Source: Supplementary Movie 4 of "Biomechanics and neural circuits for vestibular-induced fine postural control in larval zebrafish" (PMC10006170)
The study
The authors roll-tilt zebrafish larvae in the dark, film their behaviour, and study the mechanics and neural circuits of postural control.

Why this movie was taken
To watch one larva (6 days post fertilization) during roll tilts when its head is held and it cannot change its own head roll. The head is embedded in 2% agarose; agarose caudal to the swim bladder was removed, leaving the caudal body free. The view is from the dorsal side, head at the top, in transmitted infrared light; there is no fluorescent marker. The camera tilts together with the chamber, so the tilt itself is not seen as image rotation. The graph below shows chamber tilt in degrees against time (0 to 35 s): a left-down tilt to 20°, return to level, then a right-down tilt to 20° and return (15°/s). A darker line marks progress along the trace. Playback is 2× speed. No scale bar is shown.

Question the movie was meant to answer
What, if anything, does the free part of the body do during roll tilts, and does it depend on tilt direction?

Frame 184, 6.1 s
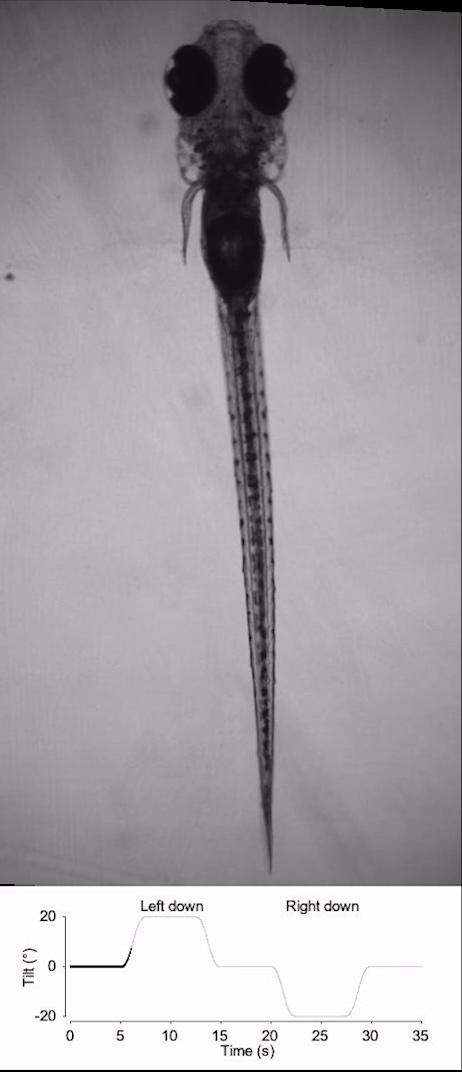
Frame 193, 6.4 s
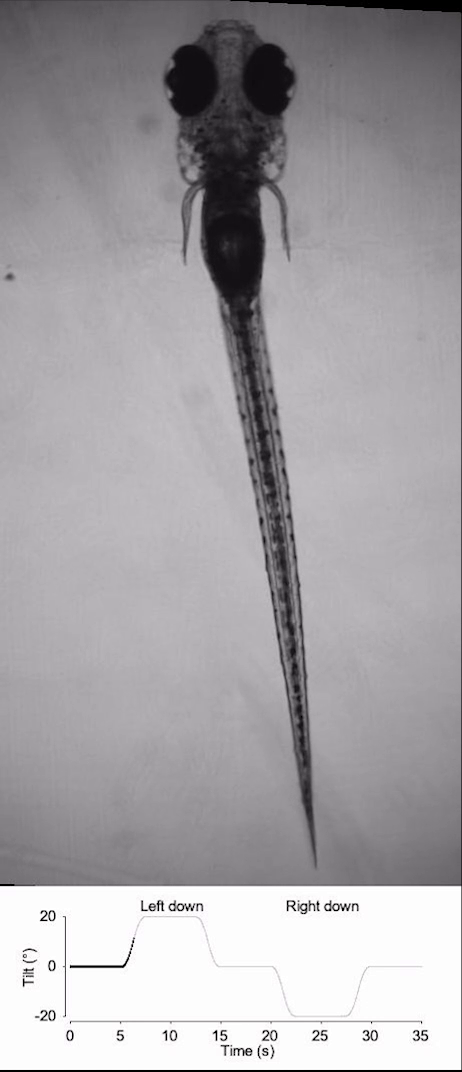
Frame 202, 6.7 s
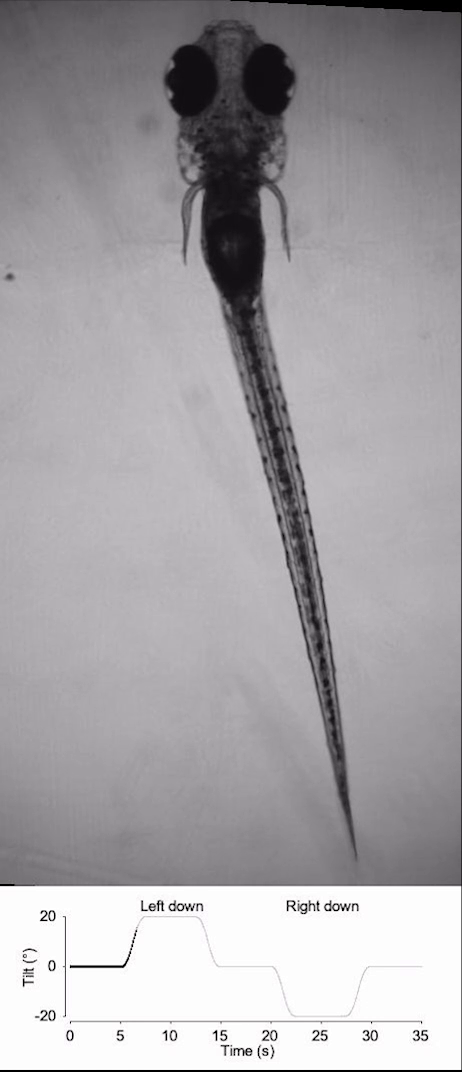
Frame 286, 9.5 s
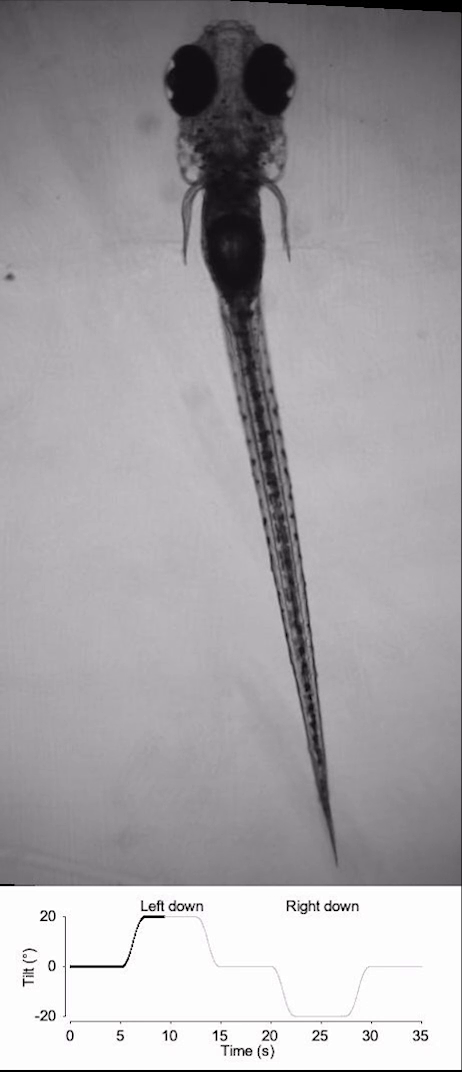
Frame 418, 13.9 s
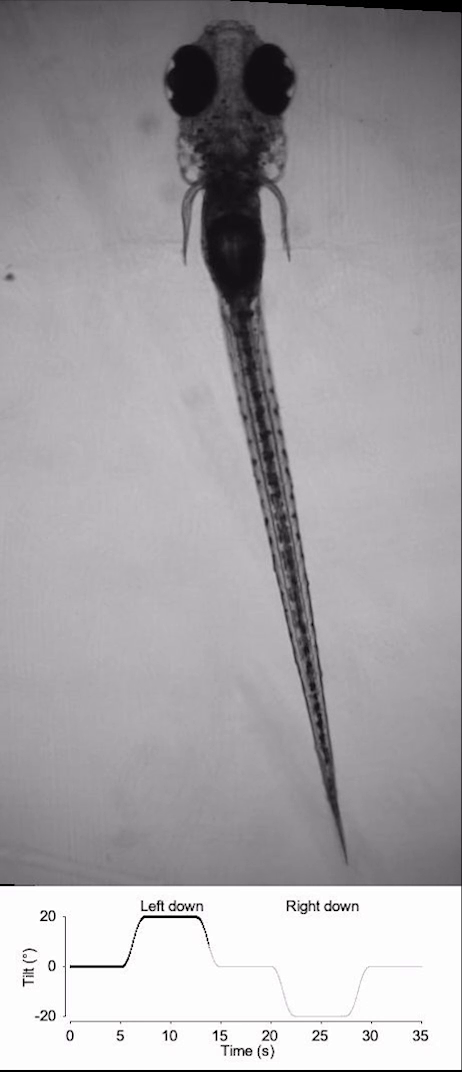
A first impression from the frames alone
The head-held larva bends toward the raised side, and the bend reverses with tilt direction. Frames: the body is near straight when level. It bends right during left-down tilt (6.1-13.9 s) and left during right-down tilt (21.2-28.7 s), each time staying bent for seconds after rotation stops. Established: gravity would pull the tail toward the lowered side, and fluid lag ends soon after rotation ends. Inference: an otolith-driven postural reflex contracts trunk muscle on the raised side. The head cannot roll, so the sensed error is never corrected and the bend acts as an open-loop readout of the drive. A slow, held, one-sided C-bend is a different motor output from a swim bout or an escape, and may be a righting manoeuvre.

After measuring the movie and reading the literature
Tilted, head-held larval fish bend body uphill
When a baby zebrafish with its head held still is rolled to one side, its free body bends toward the raised side (both tilts of the one fish in this movie), and this is the paper's own illustration of a reflex that the authors already named and explained.

No paralysed or otolith-deficient fish was available to me, so the movie alone cannot show the cause. What it shows is clear. A larval zebrafish with its head fixed in gel cannot right itself, and when rolled it bends its free body toward the raised side: 2 of 2 tilts, one in each direction, in one fish. The body axis is steady to 0.08° at level, swings 17.4° right in left-down tilt and 13.5° left in right-down. Bending begins when tilt reaches roughly 5° and peaks near the end of the ramp. The head moves less than half a pixel, so this is not a camera effect.

Two corrections. The bend is not simply held: at constant tilt it sags to about half its peak, although other fish in the paper sag little (Fig. 7h). And it is a hinge behind the swim bladder with a nearly straight tail, which the gel edge may help to set.

In the other movies, fish free to roll bend uphill early in 4 of 4, but only the methylcellulose and deflated-bladder movies are clean. The first fades as the fish rights itself and the second persists. In the intact and fin-removed movies the measured angle later changes sign as the view becomes oblique.

The reader's interpretation is supported, by the paper rather than by the movie. Gravity would pull the other way, and fluid lag would not outlast rotation by seconds. Ablating tangential-nucleus neurons on one side impairs the bend for that side down, and activating them bends a level fish. Slow hypaxial muscle is active mainly on the raised side, with a small rise on the other, and ablating it reduces the bend about three-fold without abolishing it. The otolith origin is inferred; pulling a utricular otolith outward with light bends the tail to the opposite side.

None of this is new. The paper names it the vestibular-induced bend reflex, shows this trial in Fig. 1f, plots rise and sag in Fig. 1g, and states both directions in words. It gives 49 trials from eight fish and proposes the righting role. A reviewer noted that the bend was known earlier.

What remains is small. At both returns the bend first grows by 3.0° and 1.1°, and about 3° lingers at level after the first tilt only. The paper's traces show such bumps in some tilts and not in others. Fluid lag or gel mechanics could explain them; one cycle in one fish cannot decide. Return ramps at several speeds with a paralysed control would.

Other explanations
1. Passive gravity sag: would pull the tail to the lowered side; the sign is opposite in 2 of 2 tilts. About 1%. The dead-fish test is missing.
2. Fluid or inertial lag as main cause: should fade after rotation ends and reverse between outbound and return ramps; the bend lasts more than 5 s, and one-sided neuron ablation reduces one direction. About 2%.
3. Swim bout or escape: smooth rise over about 1.6 s and no oscillation. Under 1%.
4. Camera or display artefact: the head is stationary within 0.4 px. Under 1%.
5. For the return-phase bump only: motion-sensitive drive, passive lag (the sign would fit) or gel mechanics. Unresolved. A passive signature at outbound onset is at most about 0.2° against bumps of 3.0 and 1.1°, which weakens simple lag but does not exclude it.

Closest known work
PMC10006170 (source; opened): identical behaviour and movie; nothing is left as new in the main finding.
PMC5606998 (opened by keyword), nearest separate paper: outward force on one utricular otolith bends the tail to the opposite side, graded with power, with gradual return. Same side rule. Differs: fictive stimulus, level fish; strong traps also evoke swimming. A tail bend when an inward force ends is reported there too.
PMC9908314 (opened by keyword): vestibulospinal neurons in roll-tilted larvae have tonic responses, decaying in some and not in others, and comparatively small phasic ones. No body bend in the passages read.
PMC11361976 (opened by keyword): roll in Xenopus tadpoles evokes loosely phase-modulated spinal firing. Other species and readout.
Left as unreported: at most the return-phase bump and residual bend.

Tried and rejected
Head drift and repeated frames: checked and rejected. Tracking at y=860 lost the tail near peaks, so the angle uses y 440-780. Tick-mark dips and the end cap in the tilt trace were ignored. Tilt-bend correlation peaks at 0.94 for 0.3-0.5 s lag, but the loop is not a pure delay because of sag and residual bend. A claim that sag and residual bend are general was dropped: Fig. 7h shows little sag. Late phases of Movies 1 and 2 were not used, and their sign is opposite to the early phase. Keyword search of the peer review file gave no match, so its opening was read directly. Six literature searches returned no separate paper with roll-tilt filming of this bend in a head-held larva; the search covers only open titles and abstracts.

